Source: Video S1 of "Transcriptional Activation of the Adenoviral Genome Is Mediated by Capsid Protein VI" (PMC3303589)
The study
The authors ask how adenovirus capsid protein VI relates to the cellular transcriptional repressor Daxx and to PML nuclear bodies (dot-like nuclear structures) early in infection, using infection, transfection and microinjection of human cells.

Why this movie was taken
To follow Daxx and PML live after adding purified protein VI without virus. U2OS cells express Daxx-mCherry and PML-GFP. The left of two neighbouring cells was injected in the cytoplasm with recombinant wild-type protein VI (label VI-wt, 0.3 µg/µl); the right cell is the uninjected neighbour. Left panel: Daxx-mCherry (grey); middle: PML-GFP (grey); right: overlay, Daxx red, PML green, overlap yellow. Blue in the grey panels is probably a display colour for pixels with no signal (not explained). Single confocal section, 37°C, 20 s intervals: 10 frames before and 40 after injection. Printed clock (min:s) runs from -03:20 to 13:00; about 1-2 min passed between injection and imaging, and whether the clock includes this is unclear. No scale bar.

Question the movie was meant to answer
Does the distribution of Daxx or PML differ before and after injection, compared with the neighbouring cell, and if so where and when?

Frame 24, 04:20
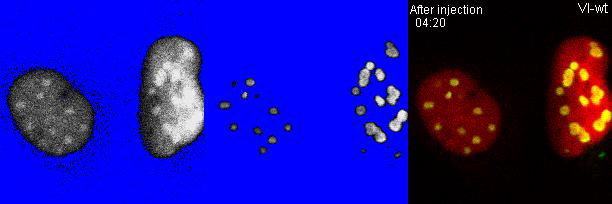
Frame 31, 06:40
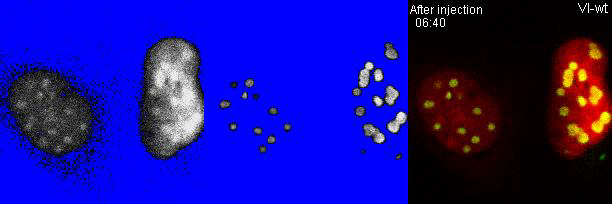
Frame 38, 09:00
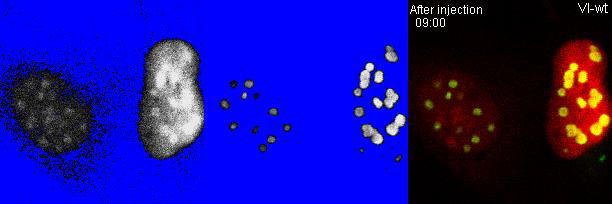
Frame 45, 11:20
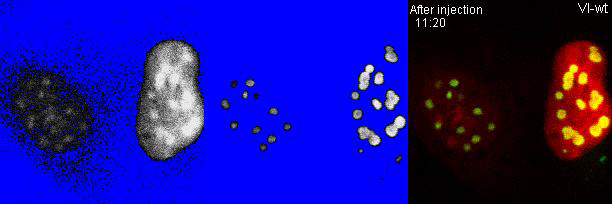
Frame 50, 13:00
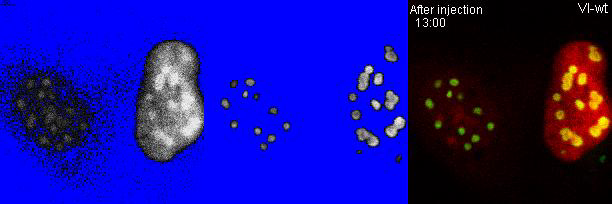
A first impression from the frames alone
Diffuse Daxx drains while the Daxx held at PML bodies above the nucleoplasm barely falls. Frames: the nucleoplasm falls by about two thirds after about 02:20, but most of the eleven PML bodies still show Daxx foci at 13:00, and their excess over the nucleoplasm falls far less (about a fifth in the earlier notes). Established: Daxx binds SUMO-modified PML and exchanges with the nucleoplasm. Inference: with fast, non-saturated binding, the bound excess should fall with the free pool. It does not, which suggests near-saturated PML sites, a slowly exchanging bound fraction, or preferential removal of free Daxx. This argues against protein VI acting mainly by stripping Daxx from PML. A focus shift before 02:20 could hide an early partial release.

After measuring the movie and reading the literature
PML-body Daxx drains too, leaving a residue
In the one cell injected with adenovirus protein VI, the Daxx on PML bodies also fell by about half or more, and a residue stayed visible on them, but how far it outlasted the surrounding nuclear Daxx cannot be separated from display and fading effects.

What speaks against the finding comes first. Daxx on the PML bodies does not 'barely fall': in the one wt-injected cell, 9 of 9 tracked bodies lost more than a fifth of their excess, and the mean excess fell 47% while the nucleoplasm fell 74% (45% and 61% on the less clipped overlay). Keeping excess better than nucleoplasm is also not special to injection. It occurs in 7 of 9 injected bodies, but also in 7 of 8 bodies of the uninjected neighbour and 12 of 12 of the fading, uninjected neighbour in S3. On the overlay scale the wt cell's lag is no larger than that S3 neighbour's.

What remains is a real-looking residue. All 10 bodies tracked back from 13:00 still carry Daxx above the nucleoplasm. In S1 one extranuclear PML speck shows no red signal, while synthetic bleed of the needed size is easily detected. This is one speck; S2 had none, and two S3 detections, apparently at the tip of a nucleus, were positive and cannot serve as controls.

The VI-M1 cell is the stronger case: mean excess stays at 42-44 while the ring falls from 71 to 23, and 7 of 7 tracked bodies keep excess better than ring. Its neighbour is steady but has only 2 trackable bodies. Before that plateau the bodies lose Daxx faster than the nucleoplasm (slope 1.6-1.7), as the wt cell does on one of two scales. That favours some early weakening of PML binding, as the authors propose, and delta54 shows clear stripping (excess 70 to 27) with recovery.

The inference of near-saturated sites is disfavoured: saturation predicts slow loss first and steep loss later, and both export cells show the reverse at every black-level offset tried, although the wt margin shrinks to 4 AIC units. A retained fraction is not shown either, because the uninjected S3 neighbour also needs a constant term. Slow exchange, competition and selective removal of free Daxx are untested; they need photobleaching, z-stacks and unclipped data.

The nearest known paper is the source itself. It reports displacement and 'rapid exclusion', and its Fig 7A shows the faint residual spots beside a buffer pair without evident loss. New is only a per-body time course from one cell per condition. It corrects the size of the first reader's effect and leaves its mechanism undecided.

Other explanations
1. Protein VI competes for Daxx at PML early and the competition fades (about 35%, can coexist with the best reading). For: early super-proportional loss in S2 (slope 1.62 grey, 1.74 overlay) and in S1 on overlay (1.47); S2 overlay ratio 0.61 to 0.50, then 1.22; delta54 strips bodies and they refill. Against: S1 grey ratio shows no dip.
2. Late lag in S1 mainly display offset, fading or focus (about 45% for S1; about 15% for S2). For: S1 and S3 neighbours. Against: S2 rises 0.50 to 1.22 on overlay while its neighbour goes 0.61 to 0.55, but that is 2 trackable bodies.
3. Near-saturated PML sites (about 10%). For: sub-proportional late loss. Against: saturation predicts flat first and steep later; S1 and S2 show the reverse at all offsets tried.
4. GFP bleed-through (about 7%). For: fitted intercept about 0.25-0.30 of PML signal in S1 and S2; two unclean S3 detections. Against: the S1 speck with spike-in, one speck.
5. 'Protein VI does not mainly strip PML' (not supported). Loss of free Daxx and weakened binding cannot be separated here, early S2 loss favours some stripping, and a protein VI fragment strips bodies in S3.

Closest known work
PMC3303589 (opened) is the nearest: same cells, reports displacement, and its Fig 7A shows the residual spots. What is left as new is only the per-body comparison with nucleoplasm over time.
PMC10152602 (opened passages): review; protein VI interacts with Daxx and may be involved in its move to the cytoplasm.
PMC12295420 (opened, searched for exchange terms) and PMC6735914 (opened): no relevant passage returned.
PMC3213115 (abstract opening only): EBV BNRF1 interacts with Daxx at PML bodies and disrupts Daxx-ATRX.
The residence-time study cited as reference 43 was not found or read.

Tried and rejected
Raw overlay red at the S1 speck as bleed (+14): rejected, blue rises by 15 too, chroma leakage. Repeated frames: none. Gamma 1.24: model order unchanged. Offset scan -10 to +30: model order unchanged, S1 margin shrinks to 4. Per-body regression on PML: unstable. Early excess did not predict late excess (r 0.09, n=10), which does not favour a fixed fraction per body; late excess correlated with late PML (r 0.60), which bleed-through would also give. Clean extranuclear specks in S2: none. First overlay script failed, replaced by a check. My first report said two of three neighbours drift but had not counted their bodies; now counted.

